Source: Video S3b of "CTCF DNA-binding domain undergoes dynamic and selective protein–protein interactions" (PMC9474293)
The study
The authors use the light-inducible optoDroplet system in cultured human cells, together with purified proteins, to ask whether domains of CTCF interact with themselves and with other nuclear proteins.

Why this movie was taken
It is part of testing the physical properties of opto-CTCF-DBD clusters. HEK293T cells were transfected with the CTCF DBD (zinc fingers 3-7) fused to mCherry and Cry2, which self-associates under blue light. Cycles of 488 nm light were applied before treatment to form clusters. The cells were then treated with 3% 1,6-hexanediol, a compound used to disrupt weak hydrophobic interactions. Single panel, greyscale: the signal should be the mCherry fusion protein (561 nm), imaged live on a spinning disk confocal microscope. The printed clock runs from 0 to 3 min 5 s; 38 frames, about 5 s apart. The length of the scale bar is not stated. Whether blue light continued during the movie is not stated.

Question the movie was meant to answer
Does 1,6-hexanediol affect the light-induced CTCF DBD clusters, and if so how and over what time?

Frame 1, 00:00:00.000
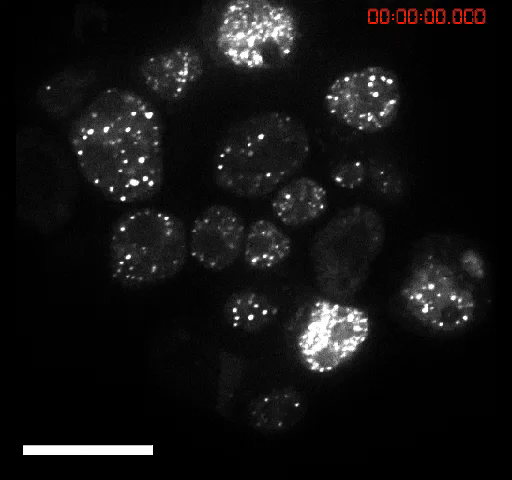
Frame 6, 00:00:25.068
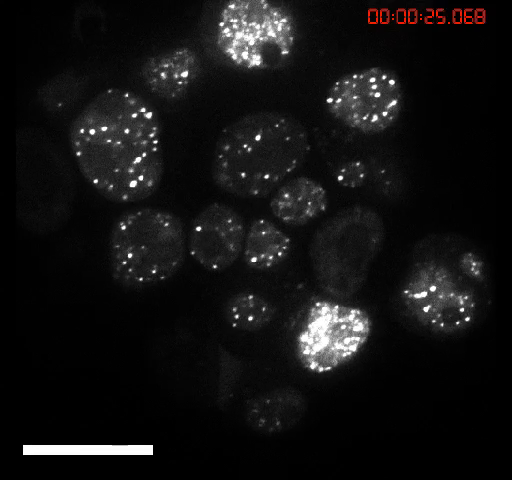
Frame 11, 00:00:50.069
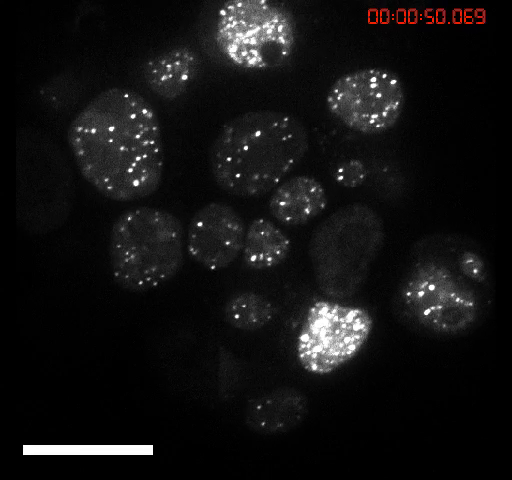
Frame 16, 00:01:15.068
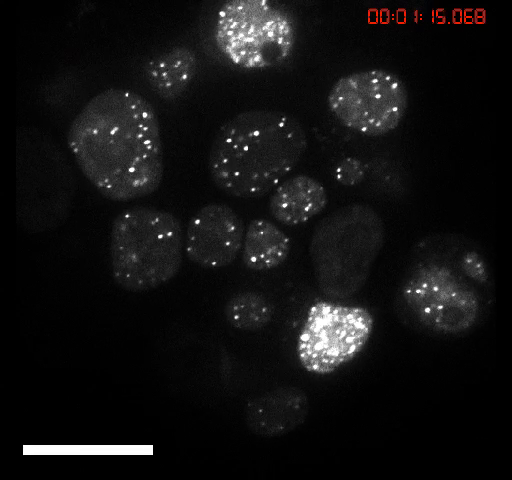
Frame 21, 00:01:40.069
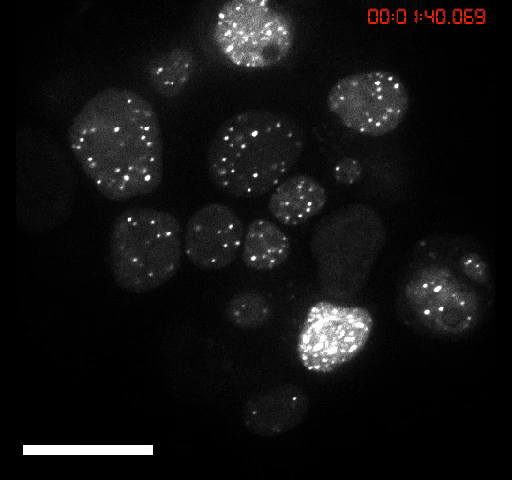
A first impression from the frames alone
Nuclei with similarly dim dispersed pools differ sharply in clustering, so no single saturation level is evident. The central oval nucleus carries bright, discrete foci over a dim nucleoplasm. The dim nucleus, whose dispersed signal looks broadly comparable by eye, has almost no foci throughout. The large left nucleus and the crowded nuclei hold clusters over much brighter pools. Simple one-component phase separation would give clustered cells a similar dilute-phase level, with cells below that level bare. The mismatch suggests that something besides fusion concentration sets clustering. Candidates are the fraction of Cry2 activated, chromatin binding sites, partner proteins or cell-cycle state. The notes attribute cell differences mainly to concentration, and this pair does not fit that easily.

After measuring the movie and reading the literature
CTCF clusters lack one shared saturation level
In 11 of 11 measured nuclei carrying light-clustered CTCF fragment the unclustered signal rose with the total rather than settling at one value, while 1 dim nucleus had only faint, fading clusters; blur and a single image plane keep this from proving why.

Two limits come first. No file holds z-stacks, DNA content or a Cry2-only control, so the cause cannot be tested. And a simulated image with a truly fixed dispersed level gave apparent slopes of 0.34 to 0.73 once blur was added, so slope alone proves little.

The reader compared a clustered central nucleus with a nearly bare dim one and inferred that no single saturation level exists. The chosen pair is poor. Their dispersed signals start alike (16.0 and 16.4), but the central nucleus holds 1.3 to 1.5 times more fusion in total. The better partner is the small bottom nucleus: same early total as the dim one (18.0 against 17.8), yet bright foci. That is one focus-poor nucleus against one match. Nor is the dim nucleus empty: faint foci in early frames fade while its total stays constant, as if weak clusters were dissolving in hexanediol. Clusters outside the section, or mainly cytoplasmic signal, are not excluded.

The broader claim is better supported. In 11 of 11 clustered nuclei the pool rises with total, slope 1.01, or 0.95±0.07 without the two saturated ones. Untreated cells (8 nuclei) give 1.10-1.18. The cleanest test is Video S1, filmed from before clusters appear: 7 of 7 nuclei, about five-fold apart in starting level, form foci yet keep 67-87% of their original signal between them early on (slope 1.13; 1.05 without the dimmest). By the end of that movie, without the dimmest nucleus, the slope is 0.80±0.23, which excludes little. Also in S1, one cytoplasm stays free of foci at a level at which one nucleus clusters.

The likely biology is ordinary. Much fusion is not activated, or is held by DNA and partners, so the pool follows expression. Multicomponent condensates are known not to fix their dilute level (PMC8289413), and chromatin binding shifts thresholds for light-driven BRD4 clusters (PMC11238092). The source paper already plots focus-free CTCF-DBD cells within a narrow expression band (Fig 1B), scatter in clustering at equal intensity for P53 DBD (Fig 6F) and weakening of droplets by DNA (Fig 5). What I did not find there is pool against total for CTCF DBD.

Verdict: real in outline, weaker in its chosen example, and a new case of a known kind.

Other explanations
(a) Out-of-focus or unresolved clusters mimic a varied pool: 25-30% as main cause. A fixed pool with haze gives slope up to 0.73. Against: 0.95-1.02 observed, and S1 regions between foci keep 67-87% of prelight signal early.
(b) B is mainly a whole-cell/cytoplasmic signal, the oval being its nucleus: 20-25%. For: focus-free whole-cell-like objects in S1 and S3a; Fig 1B control. Against: inner/surround ratio 0.59 to 1.05 parallels nucleolus-like ovals in 3 of 3 neighbours tested (C, D, E: 0.63-0.68 to 0.89-1.13) and B's area is nuclear-sized.
(c) B's clusters lie outside the section: 15%. Against: outline width 5-7 px, similar to M and D, and a resolved oval; edge fits were noisy and no z-stack exists.
(d) Ordinary expression difference: explains part of A versus B (1.3-1.5x), not M versus B.
(e) Display scaling: gamma alone cannot turn a constant into a proportional pool; background choice tested.
(f) Uneven light, cell cycle, DNA content: cannot be tested.

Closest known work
PMC8289413 (eLife 2021; opened at passages): buffering fails in heterotypic condensates; summarises Riback et al. 2020, in which free component rises with total. Same: dilute level not fixed. Differs: modelling/other proteins; no CTCF or Cry2. Riback itself not opened.
PMC11238092 (BRD4 Corelets; opened at passages): chromatin binding shifts the threshold of light-driven clusters; chromatin-supported clusters have no unique saturation concentration. Same idea; differs in calibrated valence, protein and direct JQ1 test.
PMC9474293 (source; opened): Figs 1B and 6F as above.
PMC12947891 and PMC10287935: abstracts only.
Left as new: only the pool-versus-total relation for CTCF DBD optoDroplets (11, 8 and 7 nuclei in three movies), uncalibrated.

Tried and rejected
Hexanediol as cause of varied pools: rejected by S3a. Bleaching of B: rejected. B as wholly unclustered: rejected. A/B as matched pair: rejected. Supralinear pool and 'dim nuclei give up more': withdrawn, because they rest on one S1 nucleus and its background. Slope alone as proof of no saturation: rejected by the simulation. Mid-movie M and J pools used late masks and were ignored. First S3a segmentation was incomplete, redone; its brightest nucleus shows pool above total, an artefact of mask or neighbourhood. Some edge fits failed on neighbours.

